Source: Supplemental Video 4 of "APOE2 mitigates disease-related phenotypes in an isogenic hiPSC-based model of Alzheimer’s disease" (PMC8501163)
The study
The authors edit human induced pluripotent stem cells (hiPSCs) carrying familial Alzheimer's disease mutations from APOE3/3 to APOE2/2, differentiate the matched lines into mixed neural cultures, and compare disease-related measurements. Magnetic sorting for the surface protein CD44 separates astrocytes (CD44-positive) from neurons (CD44-negative).

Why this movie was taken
It is part of the functional check of the sorted populations. The cells come from the APOE2/2 line with an APP gene duplication (APPdp). All are loaded with the dye Fluo-4-AM (green, brighter when calcium rises); activity is spontaneous. Two recordings share the file: the first frame is labelled "APPdp E2/2 ASTROCYTE" and the last "APPdp E2/2 NEURON", so they appear to play one after the other; the switch point is not stated. Widefield fluorescence, 20x objective, 1 frame per second for 300 s per recording. The printed clock reads 00:00 in the first frame and 04:59 in the last, so it presumably restarts between recordings. No scale bar.

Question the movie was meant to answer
What spontaneous calcium activity, if any, does each sorted population show, and does it differ between them?

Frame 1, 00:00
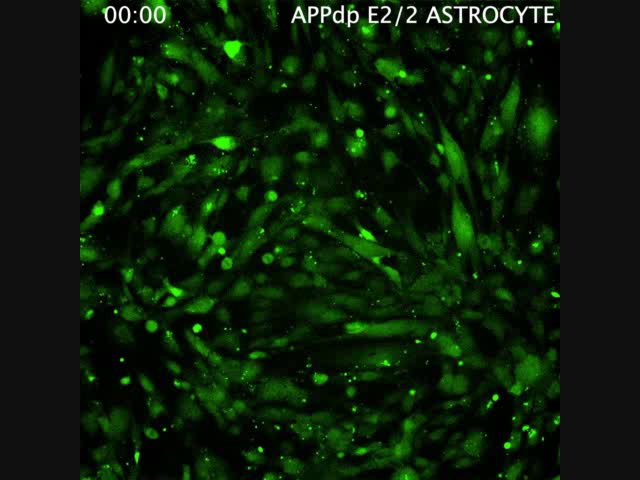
The CD44-positive astrocytes form a crowded layer of broad, flat cells and long spindles, many lying parallel in curved streams, as adherent glia often do in culture. Each cell's esterases have trapped Fluo-4, which brightens when it binds free cytosolic calcium. In astrocytes generally, calcium is kept low by pumps and rises when IP3 receptors release it from the endoplasmic reticulum, often after ATP or glutamate acts on surface receptors. These rises last seconds to tens of seconds and can pass to neighbours through gap junctions or released ATP. Neurons instead admit calcium mainly through voltage-gated channels when they fire, giving sharper onsets. The recording asks whether unstimulated astrocytes carrying APP duplication and APOE2/2 signal spontaneously, and whether the sorted neurons behave differently; one frame per second suits slow glial events but cannot resolve single spikes.

At the start, most astrocytes show dim, fairly even dye, consistent with resting calcium. A few spindle-shaped cells are much brighter and may be caught during a rise, but heavier loading or greater thickness could look the same. The small, round, intense bodies are probably detached or dying cells and dye-filled fragments. One frame cannot show activity; only brightening and recovery within the same cell will.

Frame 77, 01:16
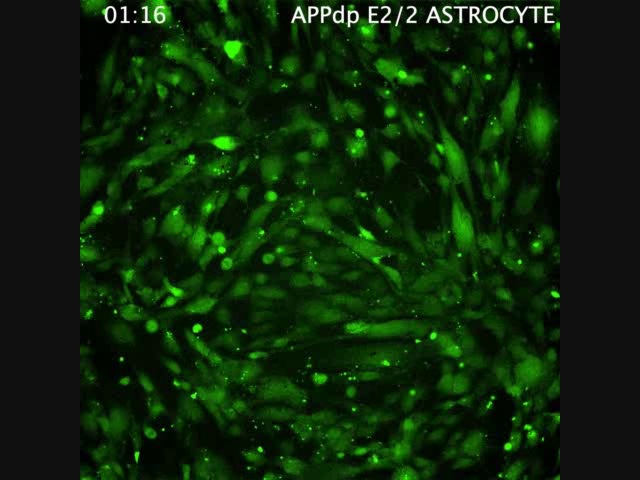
One astrocyte in the layer fires a large, spontaneous calcium transient and then recovers. In this broad, flat cell, marked by the authors' arrow, calcium rises first at one end at 00:26, sweeps across the body by 00:32, holds until about 00:40 and is near baseline by 00:50. The crossing of one cell in about 6 s fits regenerative release, with IP3 receptors the likely source and SERCA and plasma-membrane pumps clearing the calcium, though the movie cannot exclude entry from outside. Return close to the earlier dim level argues against lysis.

Two distant sites start within about 2 s of it: a small, oval cell near the opposite side of the field rises and recovers between 00:28 and 00:36, and a cell of a touching pair brightens weakly for about 8 s. Nothing travels between them, so this is coincidence or a shared cue rather than a spreading wave.

A small, compact body among the spindles, perhaps a rounded cell or a swelling on a process, brightens at 00:12 and again at 00:46, so at least one site repeats. The large bright spindle cells stay steady, favouring heavier loading or thickness. Signalling here is sparse and mostly single-celled so far.

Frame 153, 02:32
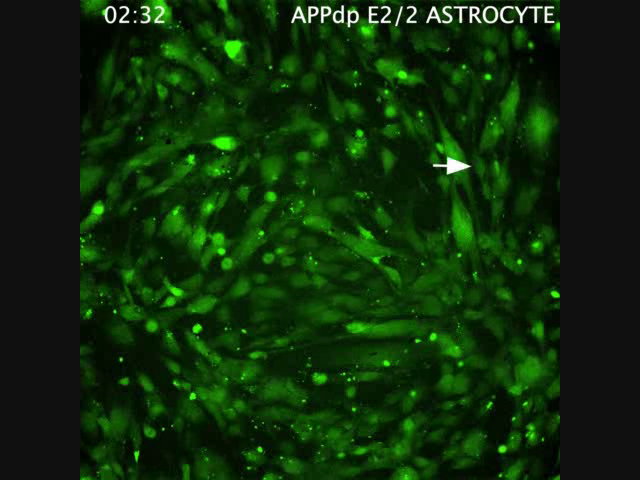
Most astrocytes hold calcium near rest, with no visible wave, while a few sites signal one at a time. A small cell near one margin rises at 01:42, stays up for about 15 s and is back at rest by 02:00, long enough to suggest maintained store release. The compact body among the spindles brightens again around 01:20 and 02:00, at much the same 35-40 s spacing as before. Such regular repeats fit cycles of IP3-driven release and store refilling, although its identity as an astrocyte is uncertain.

Near the opposite margin, a small, elongated cell starts a slow climb at about 02:22 and has roughly doubled its signal by 02:32. This is probably another spontaneous transient still building, with store release the likely but untested source. Only its return to baseline would rule out a loose, dye-filled body drifting in. Its neighbours do not brighten with it.

The authors' new arrow points elsewhere, at slender cells beside the two large spindles. These show no clear rise yet, so it may mark an event about to start.

The large spindles keep much the same signal, again favouring dye load or thickness over activity. Resting astrocytes here appear to fire rarely and independently.

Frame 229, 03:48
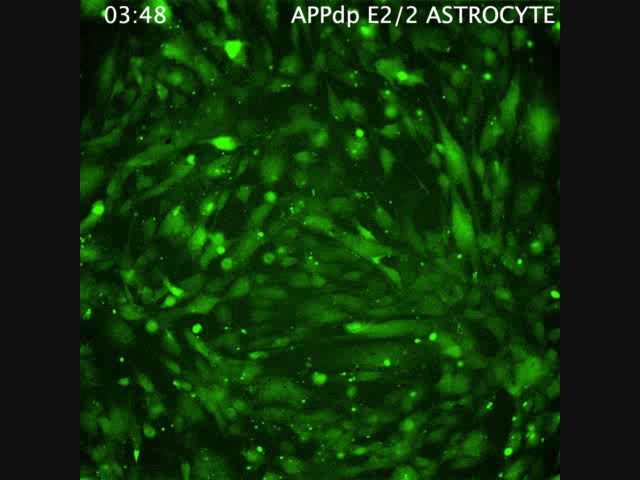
Three astrocytes fire with overlapping but strikingly different time courses. The arrowed slender cell jumps between 02:36 and 02:40, stays brilliant from its body into its process through 03:24, is fading by 03:36 and is near rest by 03:48. The earlier arrow therefore marked an event about to start. A rise lasting about a minute probably needs continued IP3 signalling or store-operated calcium entry to offset the pumps, though a saturated signal could hide repeated peaks.

The small elongated cell near the edge, already climbing at 02:32, takes until about 02:40 to near its plateau and falls between 03:04 and 03:12; that return in place supports a real transient over a drifting body. A broad cell at another margin switches on between 02:52 and 02:54, dips around 03:02, peaks again at 03:04-03:06 and is off by 03:10. Its dye-dark nucleus stands out inside a flooded cytoplasm, and the dip suggests two release episodes within about 15 s.

The compact body repeats once more, around 02:36. The three large responders lie far apart and the cells between them mostly stay quiet, arguing against a travelling wave. Independent firing remains likeliest, although a shared diffusible cue cannot be excluded.

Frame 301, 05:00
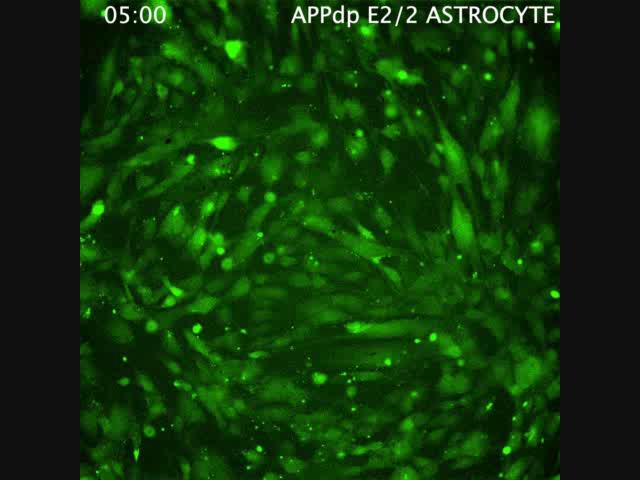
Several more calcium rises occur in the otherwise resting layer, each confined to one cell or a touching pair. A small cell rises and recovers between about 03:50 and 04:04. In a tight clump of small, rounded cells, one lobed cell, or two touching ones, climbs from about 04:10, peaks at 04:24-04:30 and is down by about 04:40, so the event lasts roughly 25-30 s with a slow onset. A small cell toward the opposite margin is up from 04:10 to about 04:26. Last, a cell of the touching pair that had brightened weakly at 00:30 flashes strongly at 04:28 and recovers by 04:36. Slow climbs and in-place recoveries suggest store release cleared by pumps rather than dye loss or drift. The overlap between 04:10 and 04:30 could be chance or a shared cue, but no rise travels between the sites.

The last flash is at or beside a site that fired before, and the marginal cell active at 01:42 brightens weakly again from about 04:24. Some astrocytes can therefore repeat, on a scale of minutes. The large spindles stay steady.

Over about five minutes, then, these APOE2/2 APPdp astrocytes signal spontaneously but sparsely, with durations varying between cells and no visible travelling wave. The sorted neurons have yet to appear for comparison.

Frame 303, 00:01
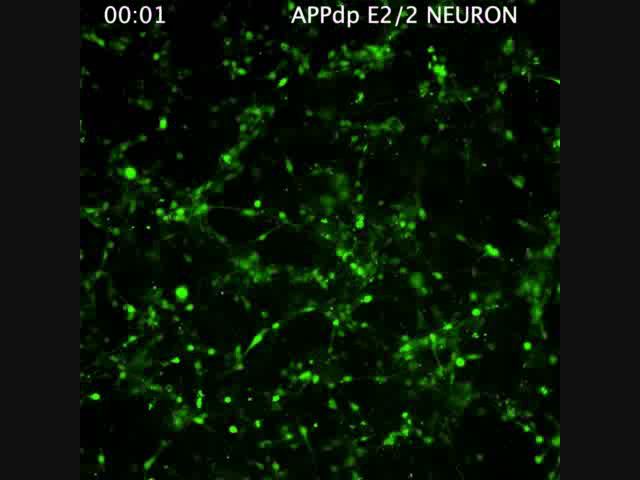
The movie now turns to a different culture, the CD44-negative neurons, so nothing between these two frames is a cellular response. Instead of a continuous glial sheet, these cells gather small, compact bodies into clumps and chains, with cell-free gaps crossed by thin processes. Such clustering is common in cultured human neurons, whose bodies often adhere to one another more than to the dish while neurites bridge the spaces. The contrast fits successful sorting, although shape alone cannot exclude CD44-negative progenitors.

Many somata already hold bright Fluo-4, but one frame cannot separate firing from dye load or cell thickness, nor can resting calcium be compared with the astrocytes across separate recordings. The smooth, round, intense bodies may be dying cells. If these neurons fire, voltage-gated channels should admit calcium abruptly, and synaptic coupling could make several cells brighten together; one frame per second would show bursts as summed transients. Neither is testable yet.

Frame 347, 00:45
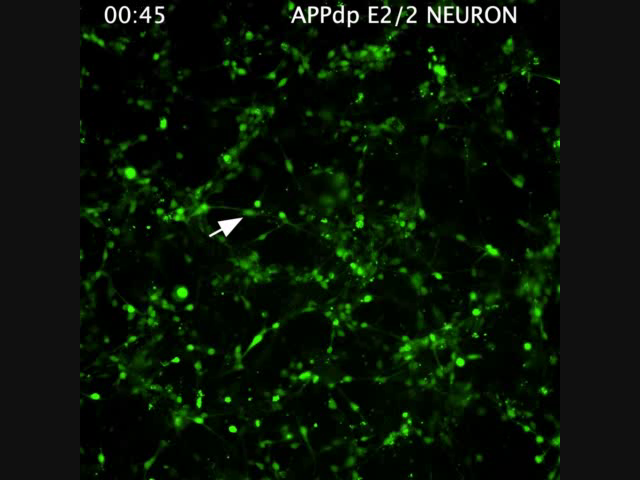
The CD44-negative culture is spontaneously active, and several cells fire repeatedly. A large, rounded soma to the right of the central clumps peaks at 00:05, again from 00:15 to 00:27 with a partial dip inside, and at 00:39-00:41, returning close to its low level by 00:09, 00:31 and 00:45. Three recoveries in place argue against dye loss or drift. Its signal more than doubles within 2 s, so calcium probably enters through voltage-gated channels during spike bursts and is then pumped out. Oscillating store release, or a residual glial cell, could look similar.

The arrowed neuron, strung along a neurite, makes small, repeated rises of about a third, at 00:15, 00:25, 00:31 and 00:39, each followed by a decay over several seconds. That sawtooth is what short spike bursts would give with a slowly clearing dye signal.

A small soma at the end of a process below a clump follows its own course: it more than doubles between 00:25 and 00:27, process included, stays up until about 00:37 and then fades. A spindle-shaped soma above the upper central clump also rises at 00:27. No network-wide burst is evident, and many constantly bright somata probably reflect dye load rather than firing.

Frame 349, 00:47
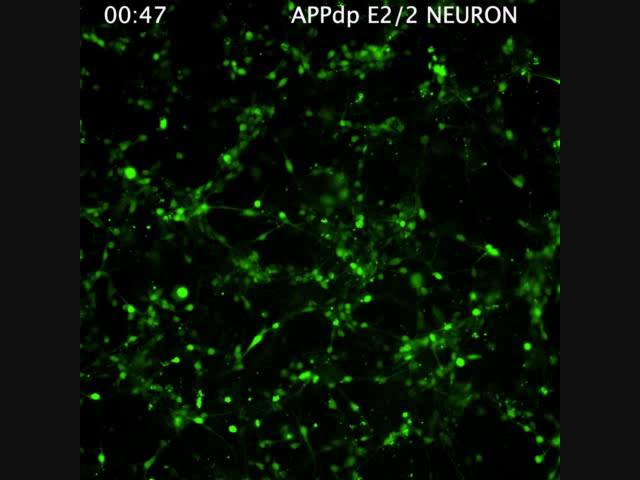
Several separated neurons raise their calcium within the same two seconds, but no more than could be expected from so many independently active cells. A small soma beside the upper central clump goes from dim to bright between 00:45 and 00:47, and the thin process leading from it lights up too. Others in the cluster to the right of centre and a few near the top of the field also brighten, while most somata hold steady. Action potentials opening voltage-gated channels in soma and neurite would explain the clearest of these rises.

A shared burst carried by excitatory synapses remains possible. However, the video refreshes its whole picture at this frame, which makes small changes appear to start together, and the number of rising cells is only slightly above what other refreshed frames show. One frame per second also cannot show which cell led.

The repeatedly firing large soma brightens slightly, and the previously arrowed neuron is part-way through another small rise, both in keeping with each cell following its own rhythm.

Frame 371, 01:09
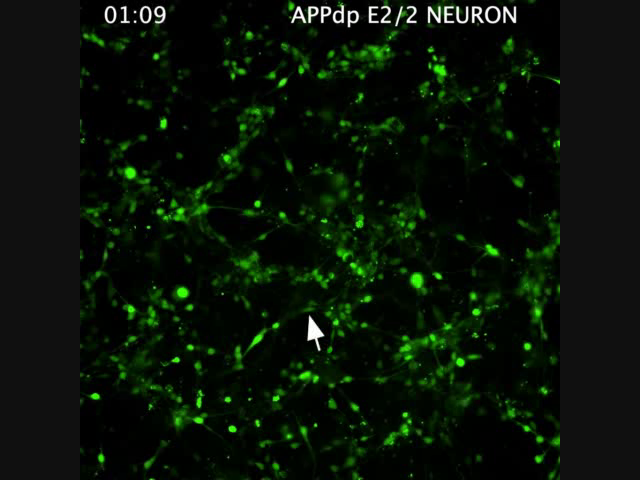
The large soma keeps firing in brief bursts. It is intense at 00:51, again at 01:01 and again at 01:07-01:09, falling close to its low level between them. The 01:01 event rises and falls within about 2 s on either side, so each is a short episode with an abrupt start and a fast end. Intervals of about 6-10 s and such fast swings favour spike bursts that open voltage-gated channels, followed by rapid pumping, although oscillating store release remains possible.

The small soma at the end of a process below the clump also repeats: it brightens between 00:55 and 00:57, stays up until about 01:01 and has largely faded by 01:09. This slower decay, about 10 s to half, contrasts with the large soma's 2 s fall, so the two cells either fire for different lengths of time or clear calcium at different rates.

The spindle-shaped soma above the upper central clump rises at 01:01 and 01:09 as well. These cells overlap at times without keeping step, so probably follow mostly separate drives. The newly arrowed slender cell along the neurite strand shows no clear rise yet.

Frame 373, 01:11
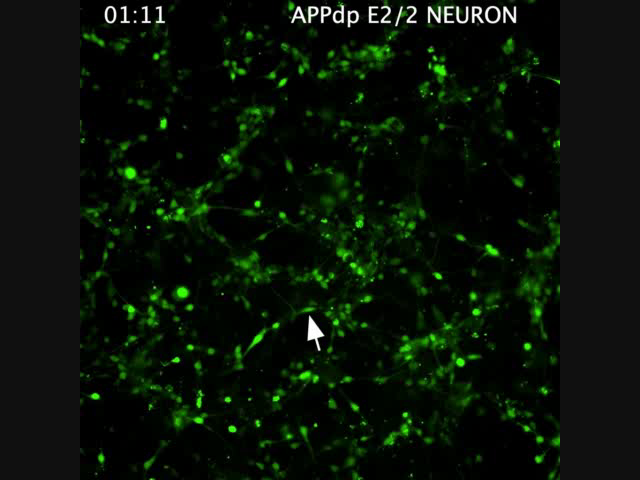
The slender neuron newly arrowed along the strand now raises its calcium by about two thirds: its soma goes from dim at 01:09 to clearly brighter at 01:11, and the thin branch leading away from it becomes visible too. A rise within 2 s that includes the neurite suggests action potentials opening voltage-gated channels throughout the cell, although store release could contribute. Its recovery will show whether this is a brief transient.

The large, rounded soma meanwhile drops from intense to near its dim resting level, again within 2 s. Clearance that fast suggests calcium entry stops abruptly while pumps keep working, but does not by itself prove neuronal firing.

One cell rises as the other falls, and few other somata change. No shared burst accompanies the arrowed neuron's rise, so activity remains confined to a subset of cells.

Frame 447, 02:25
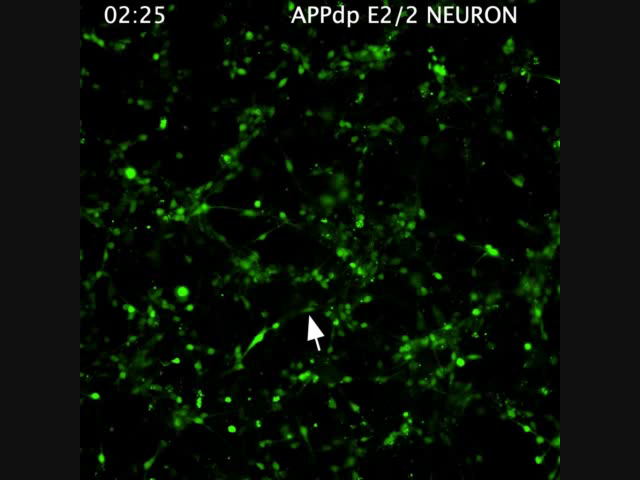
The arrowed neuron fires again and again. After 01:11 its calcium jumps at 01:17 and 01:25, once at 01:39, and then in a second group at 01:57, 02:03 and 02:09, before settling by 02:25. Each jump is complete within 2 s and the isolated one decays to half in about 4 s. Sharp onsets, a smoother decay and stacking of successive events are what repeated spike bursts through voltage-gated channels would give, and make slow store release less likely as the sole source.

The large, rounded soma peaks at 01:19, 01:23 and 01:29, then more weakly at 01:39 and 01:47. After that it makes no large rise, only a faint one at 02:19, so its activity has run down or paused.

At 01:39 the arrowed neuron, the large soma, the spindle-shaped cell above the upper central clump and a few cells in the cluster right of centre all rise within the same 2 s. More cells rise together here than independent firing would usually give, so a brief, partial network event, perhaps through excitatory synapses, is plausible. Most somata still hold steady and these cells otherwise keep their own timing.

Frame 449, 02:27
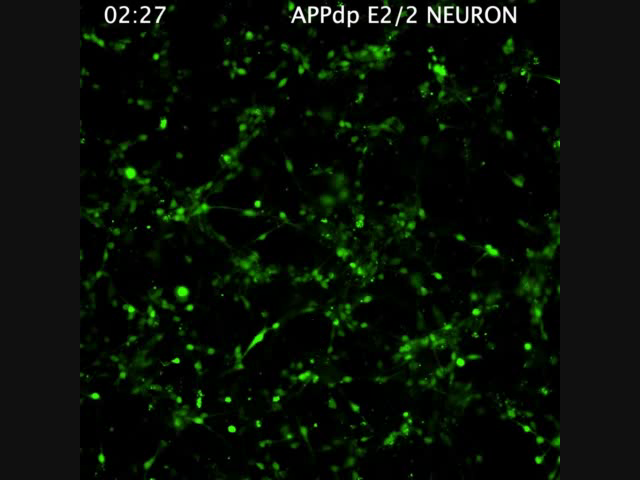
Most neurons stay quiet over these two seconds. The slender neuron on the strand keeps the low calcium it had reached at 02:25, and the authors' arrow is now gone. Its soma and branch show no new rise, so its last group of transients has ended, with pumps holding calcium near rest and no new burst reopening voltage-gated channels. Two seconds is too short to tell whether another will follow.

The large, rounded soma also stays dim. A few cells brighten slightly, including the neuron first arrowed in this recording and a soma in the lower-left cluster, but nothing like the joint rise at 01:39. The bright spindle-shaped cell lower on the strand is unchanged, which fits dye load or thickness better than firing. Since earlier rises were complete within 2 s, this marks a real pause in the most active cells, although single spikes could pass undetected.

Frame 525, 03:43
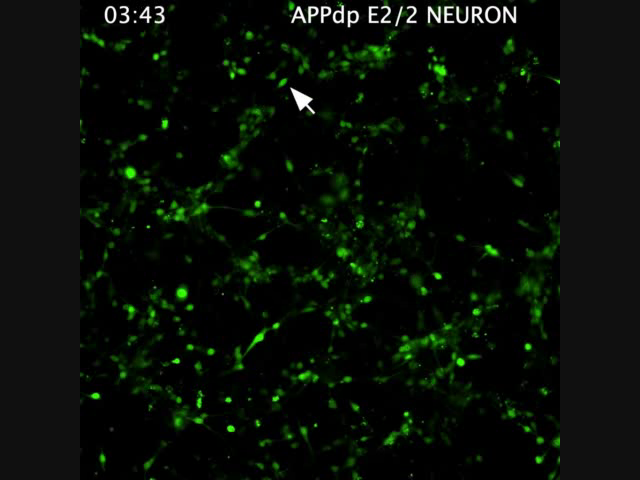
The neurons stay active, with different cells taking the lead. The newly arrowed cell, a short spindle-shaped soma above the upper central clump, fires clear transients at 02:35, 02:49, 02:55, 03:13 and 03:33. Each rises within about 2 s, the largest from a dim level to about twice it, and decays over several seconds. Spike bursts opening voltage-gated channels are the likely cause, and the arrow marks a cell that is indeed firing.

The slender strand neuron fires repeatedly too, between 02:33 and 03:29 at intervals of about 6-20 s, and rises with the spindle-shaped cell at 02:49 and 02:55. Such overlaps hint at partial coupling, but many of their events do not match.

The large, rounded soma stays dim until 03:25 and then resumes with sharp peaks at 03:27, 03:33 and 03:39. Its pause of roughly a minute and a half between large rises, followed by full-size events, indicates activity in bouts rather than injury or dye loss.

The whole field fades gradually through this recording, which photobleaching or dye loss explains better than a fall in resting calcium.

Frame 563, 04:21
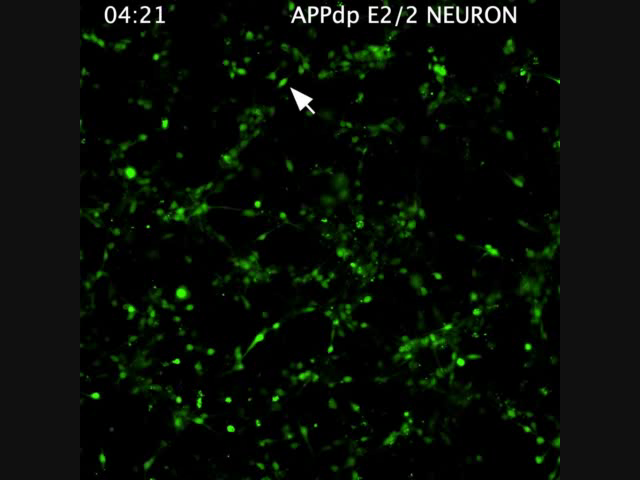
The arrowed spindle-shaped cell fires, rests and fires again. It jumps at 03:47, decays to half within about 4 s, stays low from about 04:03 to 04:15 and jumps again at 04:17. Its rest of about 20 s is longer than most of its earlier intervals, so its bursts are irregular. Renewed entry through voltage-gated channels, with pumps clearing calcium between events, remains the likely cause, but intermittent store release could contribute.

Other cells follow their own timing. The slender strand neuron fires at 03:53, 04:03, 04:11 and 04:17. A soma to the right of the central clumps peaks at 04:03 and has largely fallen by 04:07. A cell below the upper-right cluster, silent until now, rises about sixfold by 04:13 and then decays over about 10 s. The small soma at the end of a process, active early on, fires again at 04:19, its process included. The large, rounded soma makes only weak rises, at 03:59 and 04:19.

At 04:03 a handful of separated cells rise within the same 2 s, including the strand neuron, more than independent firing would usually give. Firing therefore looks mostly asynchronous, with occasional loose coincidence.

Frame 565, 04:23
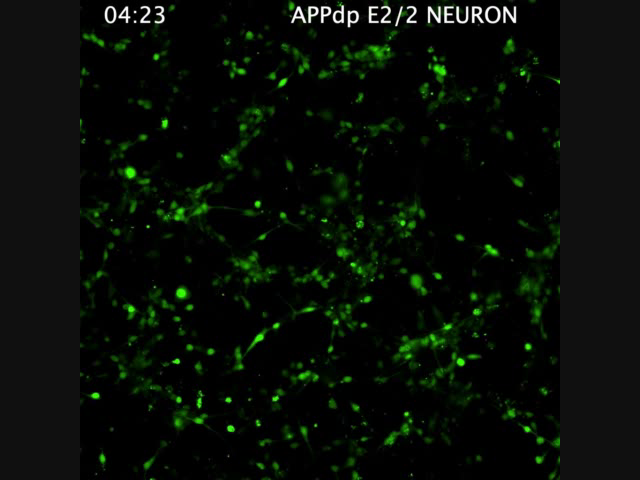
Several separated neurons raise their calcium within the same two seconds, a candidate for another partial network event like those at 01:39 and 04:03. The large, rounded soma more than doubles, following its weak rise four seconds earlier, which fits firing in bouts. The slender strand neuron brightens too and its thin branch reappears, as in its first arrowed transient. The spindle-shaped cell that had been arrowed rises, with its process now visible, and a small soma in the cluster right of centre and another near the lower right light up.

Rises this fast that extend into neurites fit spike bursts opening voltage-gated channels, perhaps synchronised by excitatory synapses. Coincidence or a diffusible cue remains possible, and the video refreshes its whole picture here, which exaggerates how many small rises seem simultaneous; the large ones are real. The coupling is partial at most: most somata hold steady, and the small soma at the end of a process falls as the others rise.

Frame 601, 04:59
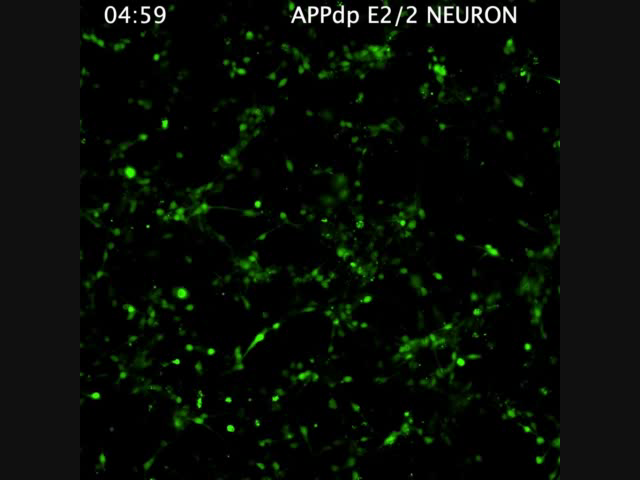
The neurons that rose together at 04:23 part company at once, so any shared burst was brief and loosely coupled. The large, rounded soma peaks at 04:25 and then fires separate short transients at 04:29, 04:35, 04:43 and 04:51, each back down within a few seconds as pumps clear calcium once entry stops. The slender strand neuron fires at 04:35, 04:43 and 04:53, coinciding with the large soma twice, and the spindle-shaped cell fires at 04:39 and 04:47. The small soma at the end of a process fires at 04:49. A soma in the central cluster rises more slowly to a peak at about 04:45, and one near the lower margin climbs until about 04:53, so slower store release or longer bursts may occur alongside.

Both populations are therefore spontaneously active in this movie. The astrocytes showed sparse transients, mostly lasting about ten seconds to a minute, with few repeats. Some CD44-negative cells fire every several seconds, often with 2 s onsets, neurite involvement and occasional partial coincidence, supporting neuronal function. Without tetrodotoxin or synaptic blockers, spiking and synaptic drive remain inferred: in mouse striatal slices, slow calcium oscillations of presumed neurons persisted in tetrodotoxin and depended on store release (PMC3893197).

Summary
Astrocytes and neurons both keep cytosolic calcium low with pumps. In other work, astrocytes raise it mainly by IP3-driven store release, neurons by calcium entry during spikes. Here the CD44-positive astrocytes mostly rested, with scattered events. One broad cell fired between 00:26 and 00:50, its rise crossing the cell in about 6 s. Between about 02:22 and 03:48 three distant cells fired, one for about a minute. Several small cells rose for about 8-30 s (00:28, 01:42, 03:52, 04:10-04:36). One compact body brightened five times at 34-40 s intervals (00:12-02:36). No wave crossed the layer.

The CD44-negative cells, clumped and linked by neurites, were more active. A large, rounded soma fired more than twenty times, with swings as fast as 2 s, in bouts separated by a pause from about 01:49 to 03:25. A slender strand neuron and a spindle-shaped cell each fired about 20 times or slightly fewer, rising within 2 s and decaying over several seconds. The first arrowed neuron made small rises throughout. A handful of cells rose together at 01:39, 04:03 and probably 04:23, while most stayed steady. Probably these were spike bursts, at most weakly coupled.

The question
The movie answers largely. Both sorted populations show spontaneous calcium activity, and the patterns differ in these two fields. Astrocyte events are sparse, mostly single and last about ten seconds to a minute (00:26-00:50, 02:40-03:40, 04:10-04:36), with few repeats. Some CD44-negative cells fire every several seconds, with fast onsets and neurite involvement (00:01-01:29, 01:11-02:09, 02:35-03:33, 04:17-04:59). Under one detection rule, about half of the active neuronal sites rose at least twice, against about one in seven astrocyte sites. Synchrony among neurons is only slightly above chance. The movie does not establish population rates, because it has one field each, nor mechanism, because no blockers were used and single spikes are unresolved; slow calcium oscillations of presumed striatal neurons can persist in tetrodotoxin (PMC3893197). Steady brightness cannot compare resting calcium. With no APOE3/3 recording in this movie, it says nothing about the edit's effect.

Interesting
1. The most active CD44-negative cell is a large, rounded soma with no obvious process, active in bouts separated by about a minute and a half. It could be a bursting neuron, a progenitor, residual glia or a stressed cell. The bouts are certain, the identity is not. Tetrodotoxin, patch recording and later staining for MAP2, GFAP and SOX2 would help.

2. Astrocyte transients vary from about 8 s to about a minute, and one crosses its own cell, yet none visibly spreads through a crowded layer. Weak gap-junction or ATP coupling is possible, but weak triggers are equally plausible. I am fairly sure about the lack of spread. Uncaging IP3 in one cell, dye-coupling assays and store or entry blockers would separate these.

3. Diffuse signal across the astrocyte layer climbs smoothly from 00:00 to 05:00, by nearly the same amount in the dark gaps as in the cells. The study's matching APOE3/3 astrocyte recording stays nearly flat. Leaked dye or stray background light seems far likelier than a calcium rise. A ratiometric or genetically encoded indicator would test it. The neuronal recording instead fades by about half, as bleaching would cause.

